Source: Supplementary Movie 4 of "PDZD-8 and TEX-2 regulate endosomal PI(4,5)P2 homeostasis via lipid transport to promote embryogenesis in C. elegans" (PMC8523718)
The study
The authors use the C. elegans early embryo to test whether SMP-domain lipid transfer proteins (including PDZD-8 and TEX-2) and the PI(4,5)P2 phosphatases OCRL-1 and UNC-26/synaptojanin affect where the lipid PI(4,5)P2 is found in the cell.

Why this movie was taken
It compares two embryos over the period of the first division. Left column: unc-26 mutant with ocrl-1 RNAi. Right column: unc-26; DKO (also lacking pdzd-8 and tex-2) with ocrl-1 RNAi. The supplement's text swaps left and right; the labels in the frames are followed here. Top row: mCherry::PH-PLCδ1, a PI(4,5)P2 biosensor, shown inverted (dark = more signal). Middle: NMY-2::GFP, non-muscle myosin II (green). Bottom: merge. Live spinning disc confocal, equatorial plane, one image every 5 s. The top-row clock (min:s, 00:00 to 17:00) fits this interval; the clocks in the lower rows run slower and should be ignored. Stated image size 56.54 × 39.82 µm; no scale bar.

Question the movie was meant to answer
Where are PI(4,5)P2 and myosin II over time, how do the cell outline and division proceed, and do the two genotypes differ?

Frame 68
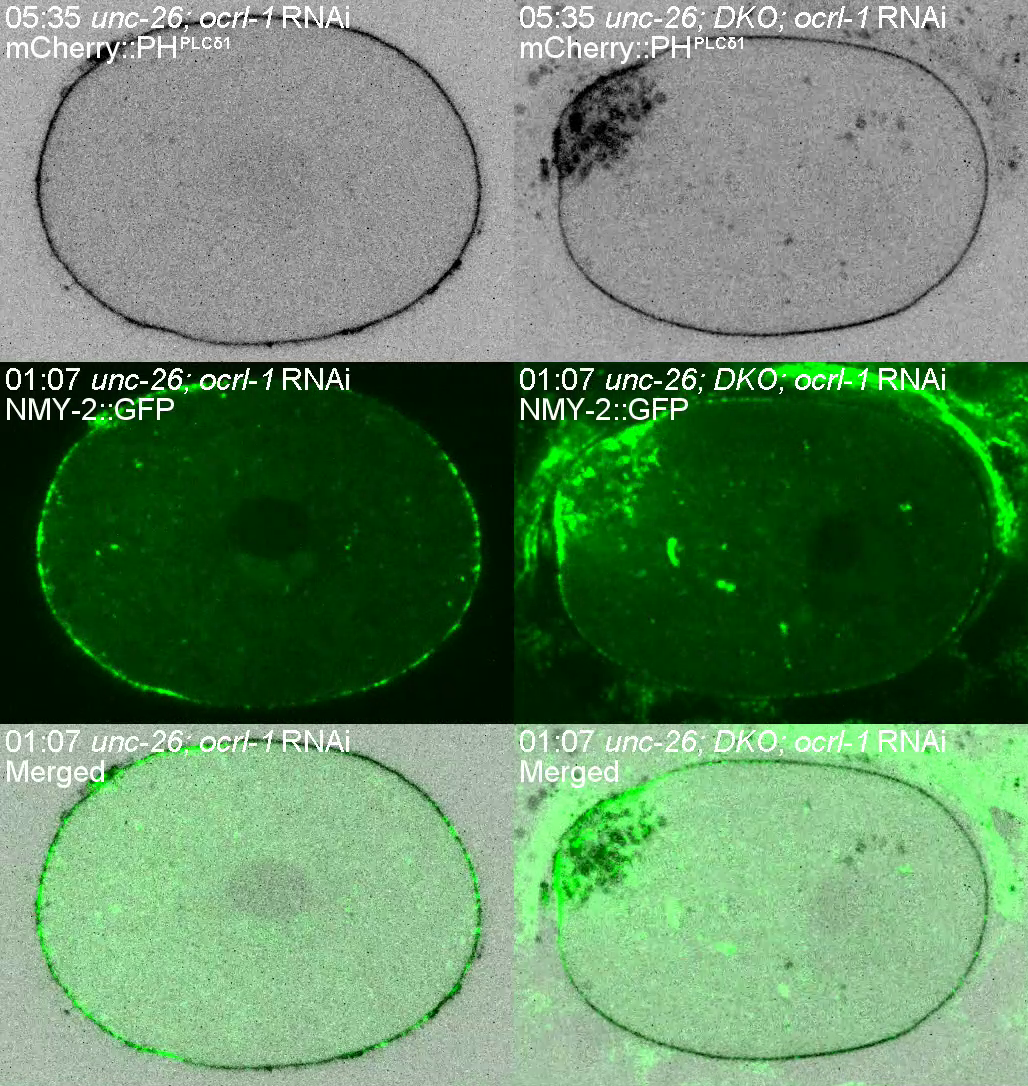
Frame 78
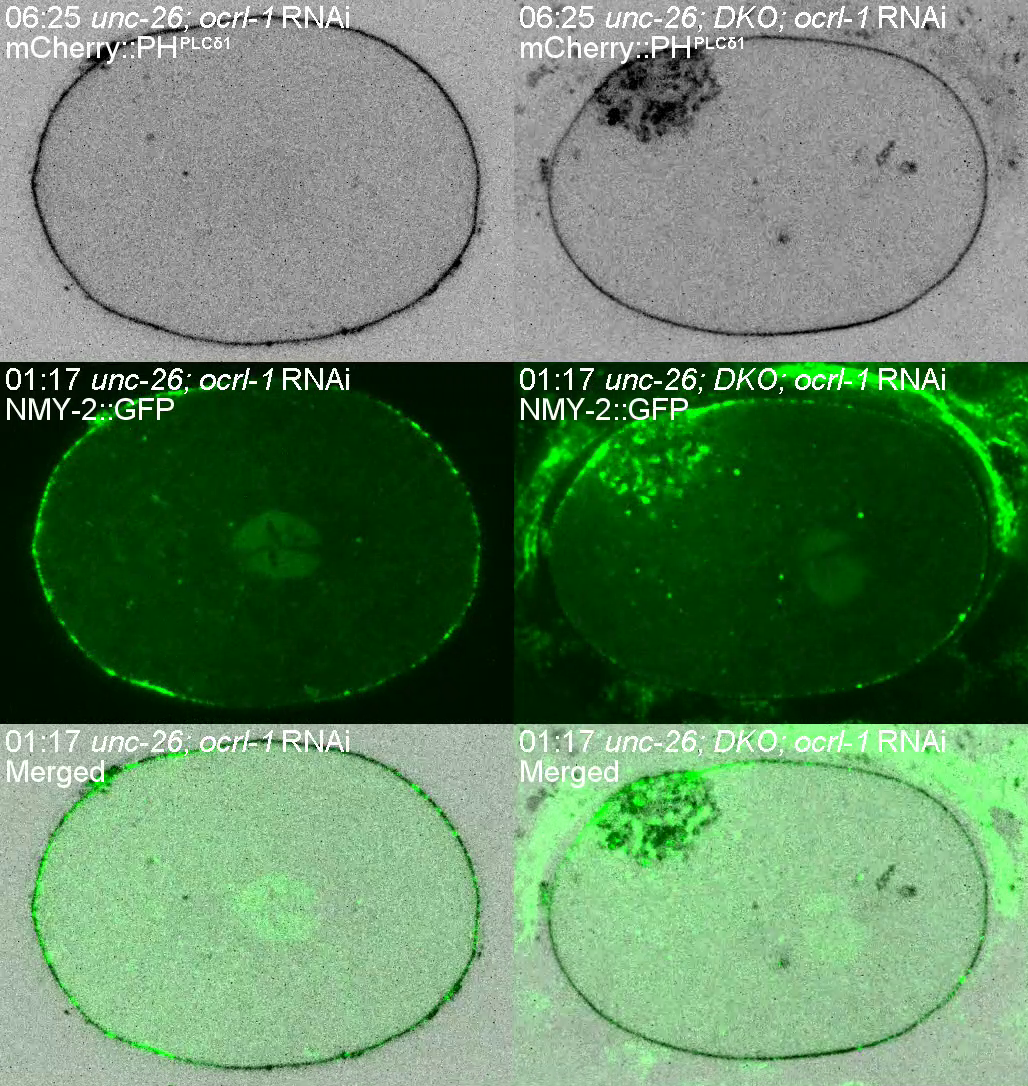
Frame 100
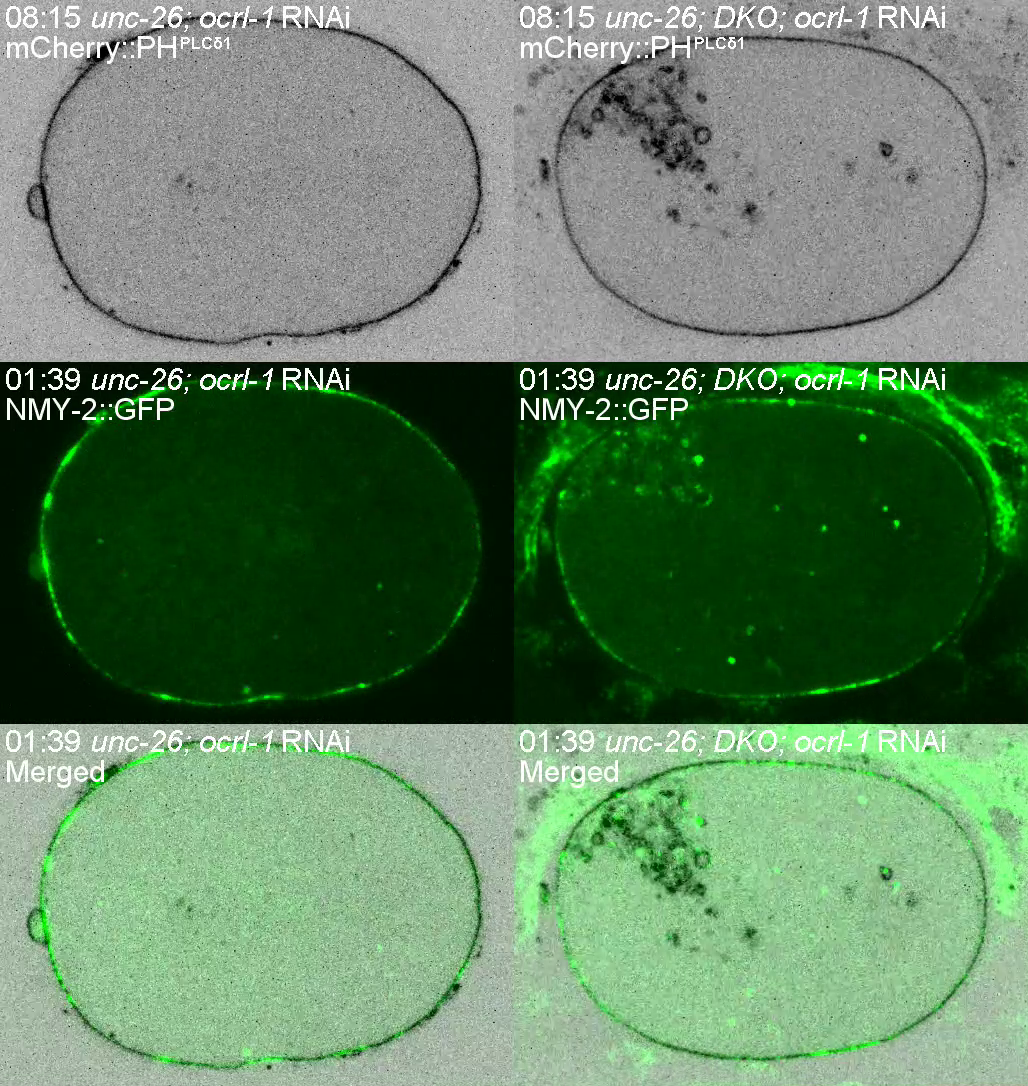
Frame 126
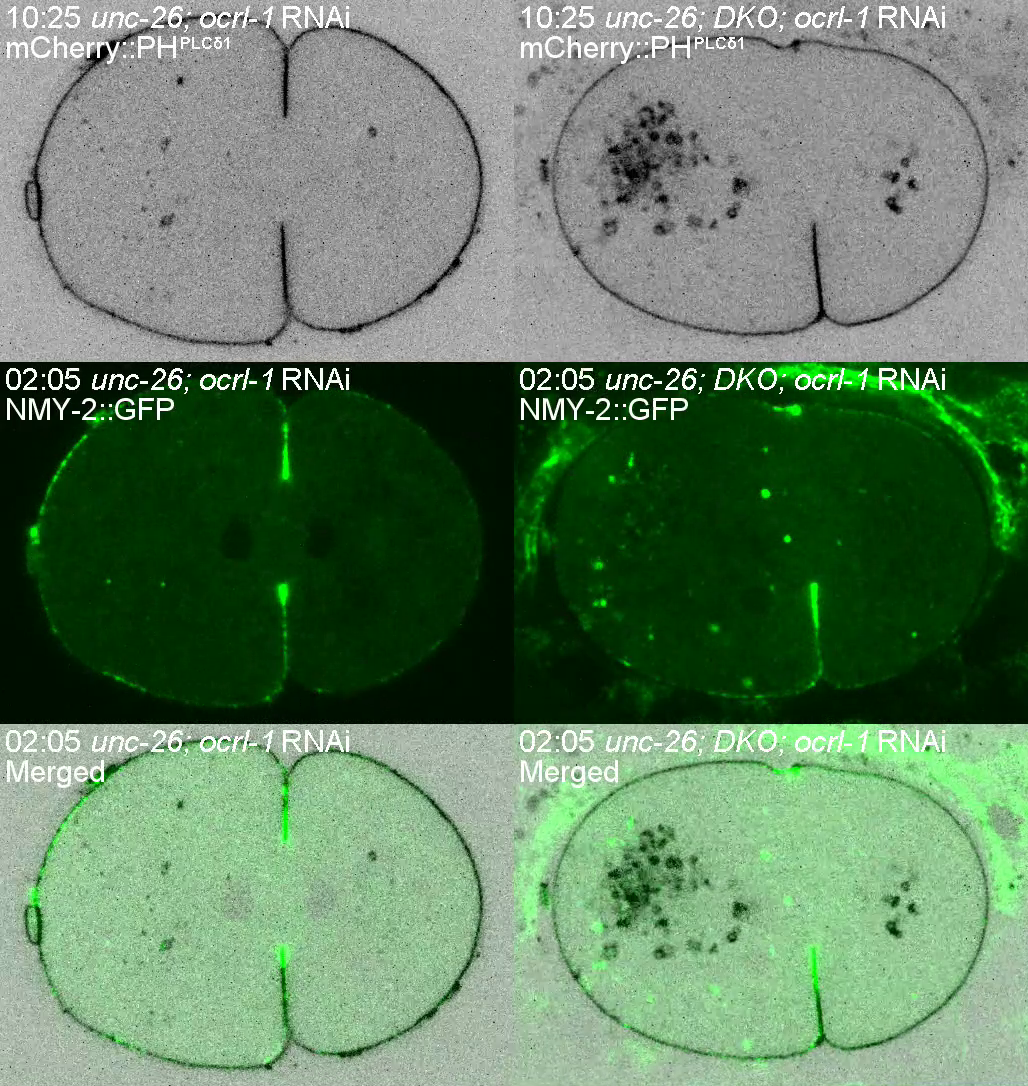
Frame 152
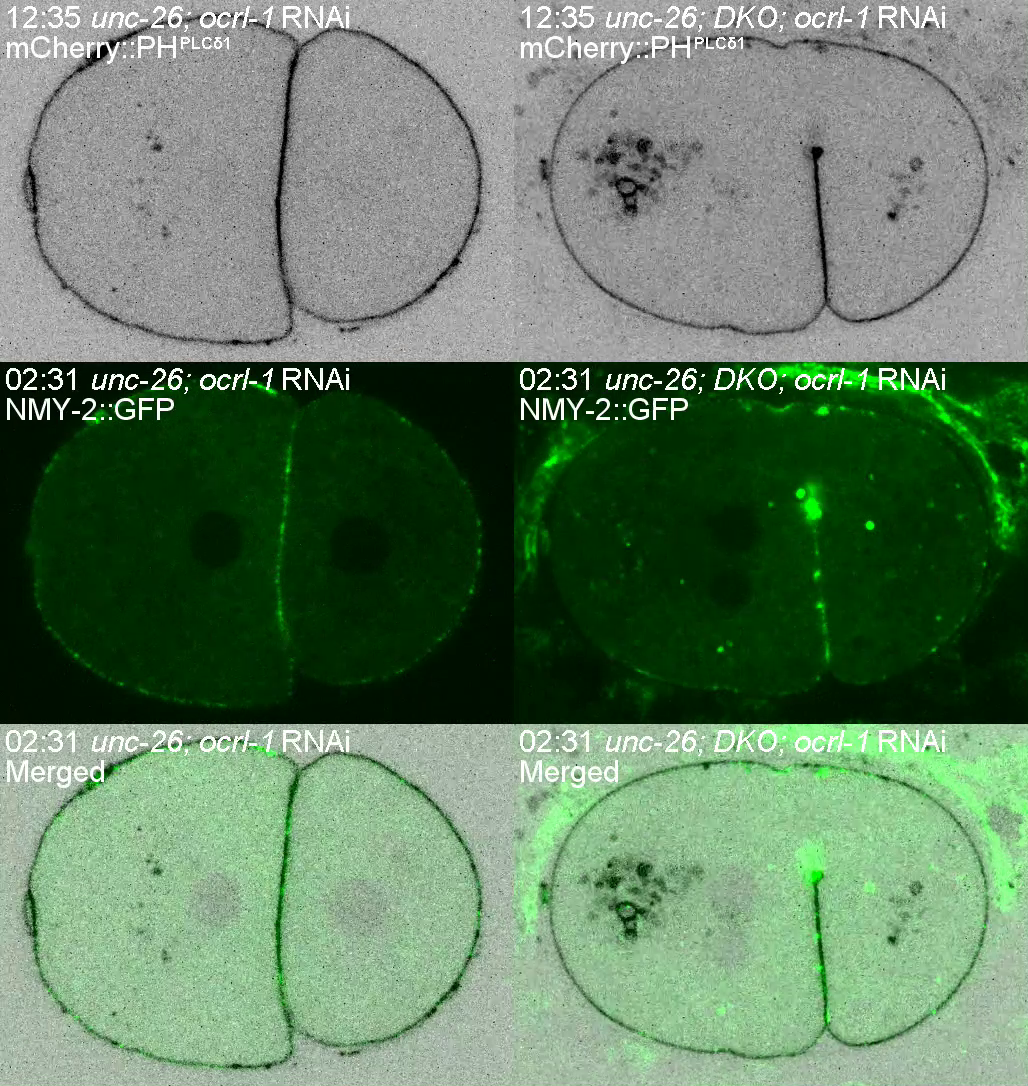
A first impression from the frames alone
Myosin loss from PI(4,5)P2 vesicles is patchy in space: outlying vesicles near the cortex keep NMY-2 rings after the inner mass has dimmed. Seen: from about 08:40 to 09:40 several hollow PH-PLCδ1 vesicles near the anterior pole still carry NMY-2 rings or arcs, while the larger, equally PI(4,5)P2-positive mass moving inward has little. Weak NMY-2 remnants remain on the outlying side until about 10:40. This qualifies the notes' global cell-cycle explanation, because vesicles in the same cytoplasm at the same time differ. Inference: closeness to the cortex, perhaps to a local RHO-1 or actin supply, may decide which vesicles keep myosin, with PI(4,5)P2 permissive but not sufficient. Vesicle age or a difference in focus could also explain it.

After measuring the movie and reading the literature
Late myosin on a few front-end vesicles
In one mutant worm embryo starting to divide, a few lipid-rich vesicles beside the front end carried the motor protein myosin for about a minute after the large clump of similar vesicles had lost it, and at least one seems to have gained it anew rather than kept it, while others equally near the cell surface stayed bare.

What cannot be tested comes first: this is one embryo in one plane, no other movie of the paper shows a second one with both markers, and no RHO-1 or actin reporter was imaged. Of two other embryos shown as stills, one is loosely compatible and one is not.

Embryos lacking PDZD-8, TEX-2 and two lipid phosphatases fill with endosome-derived vesicles rich in PI(4,5)P2, a lipid normally kept at the cell surface. The vesicles attract myosin II. Does the myosin leave them all together as the cell starts to divide?

Here it does not. By frame 105 the inner mass had an excess of 1 grey level while the group beside the anterior pole had 26, and at frame 116 it was 5 against 49; both were near background by frame 122. Counting hollow vesicles over frames 103-117, 10 of 13 detections at the anterior pole carried a myosin rim, against 0 of 20 elsewhere near the membrane and 0 of 42 deep; random spots gave 2-4% or less, apart from 17 of 418 near the membrane away from the pole. Repeated detections of the same vesicle inflate these counts; perhaps 2-4 pole vesicles are involved. Bleaching, saturation and repeated frames do not explain it.

The reader's word 'keep' is not right. One outlier, followed by hand, was undecorated at frames 101-102, gained a rim at frame 103 and held it, with ups and downs, for about 65 s. That is longer than the ~10 s the authors describe and does not look like their brief burst, which a vesicle 10 um deep did show at frames 98-100. That one is their Fig. 4e and Movie 5, cut from this same embryo.

Nor is closeness to the membrane the rule. Two lipid-bright vesicles 2-5 um from it stayed bare, one of them even after drifting to the edge of the pole zone. So the pole is not sufficient either, and vesicle identity may matter. When the cluster later returns to the pole, in the next interphase, it carries no myosin.

Other results weaken the case. More than half of the bright myosin near the pole is off the vesicles, and shifted masks give about half of the signal, so free foci contribute. Some non-pole sectors show a small excess at times.

The paper reports loss at cytokinesis and labelling of only a subset of vesicles, and its Fig. 4a shows the outliers without comment. The order in space is not described there, nor in the papers found. What remains is a modest refinement: PI(4,5)P2 permits myosin binding but does not suffice. Why the anterior pole is open inference.

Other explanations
1. Distance from the plasma membrane alone (the reader's inference), about 10%. For: depth gradient from frame 76 on. Against: 0 of 20 near-membrane detections away from the pole are decorated at frames 103-117; near vesicles B (9 of 9 frames) and C (11 frames, -5 to +9) are bare. Near-membrane mass at frames 161-205 has no excess, though in the next interphase.

2. Vesicle age or identity, about 20%. For: dyn-1 RNAi in the paper shows the vesicles arise by endocytosis; A (PH rim about 51-75) is fainter than B (77-100). Against: no birth was seen; A was already present, undecorated, at frames 101-102. Not excluded, and it would explain why A and B differ.

3. Free NMY-2 foci overlying or docking on vesicles, about 15%. For: over half of bright NMY-2 area near the pole is PH-negative; shift null only modestly beaten; a bright focus sits beside A at frames 101-105. Against: random-spot rate is 31 of 877 against 10 of 13, and rims are labelled with an unlabelled lumen at frames 104-108.

4. Chance: asynchronous recruitment, as the paper describes, with no true position effect, about 25% (few independent vesicles).

5. Focus, bleaching, glare or folded membrane, each under 5%: PH rims are sharp and closed, lumens dark, backgrounds local. No z-stack.

Causes can act together, so shares overlap.

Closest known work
Nearest, opened: PMC8523718 (source, passages). Same embryo; reports loss at cytokinesis, subset labelling, ~10 s association. Left as new: that late labelling is confined to a few anterior-pole vesicles, and that one of them holds myosin for about 65 s.
PMC6408333 (opened in passages): fly cells lacking dIPIP or dOCRL carry Rho1, anillin and myosin light chain on PI(4,5)P2 vacuoles during division, frames every 12 min; nothing on position or order of loss in the passages read.
PMC5354522 (opened in passages): RhoA-paced myosin pulses of about 30 s in the zygote cortex; plasma membrane, earlier phase.
PMC9799973 (abstract only): ECT-2 depleted from the posterior cortex; a lead for an anterior bias, untested on vesicles.
PMC4358339 (abstract only): OCRL loss and actin comets on coated vesicles.
Eight searches found no report of position-dependent myosin loss from endosomes.

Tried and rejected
First loose ring detector: about 75 detections per frame with equal rim and lumen; its depth correlations (rho to -0.77) are not used. Replaced by the strict detector with random-spot controls.
Short repeated bursts at the pole: not supported, since A never clearly returns to bare between frames 103 and 116.
Passive retention: A is undecorated at frames 101-102, and the region's signal rises later.
Movie 5 as a replicate: same embryo.
Posterior cluster as control: too few near-cortex pixels at frames 100-130.
Shifted-mask colocalisation: mostly inside its null's 95th percentile.

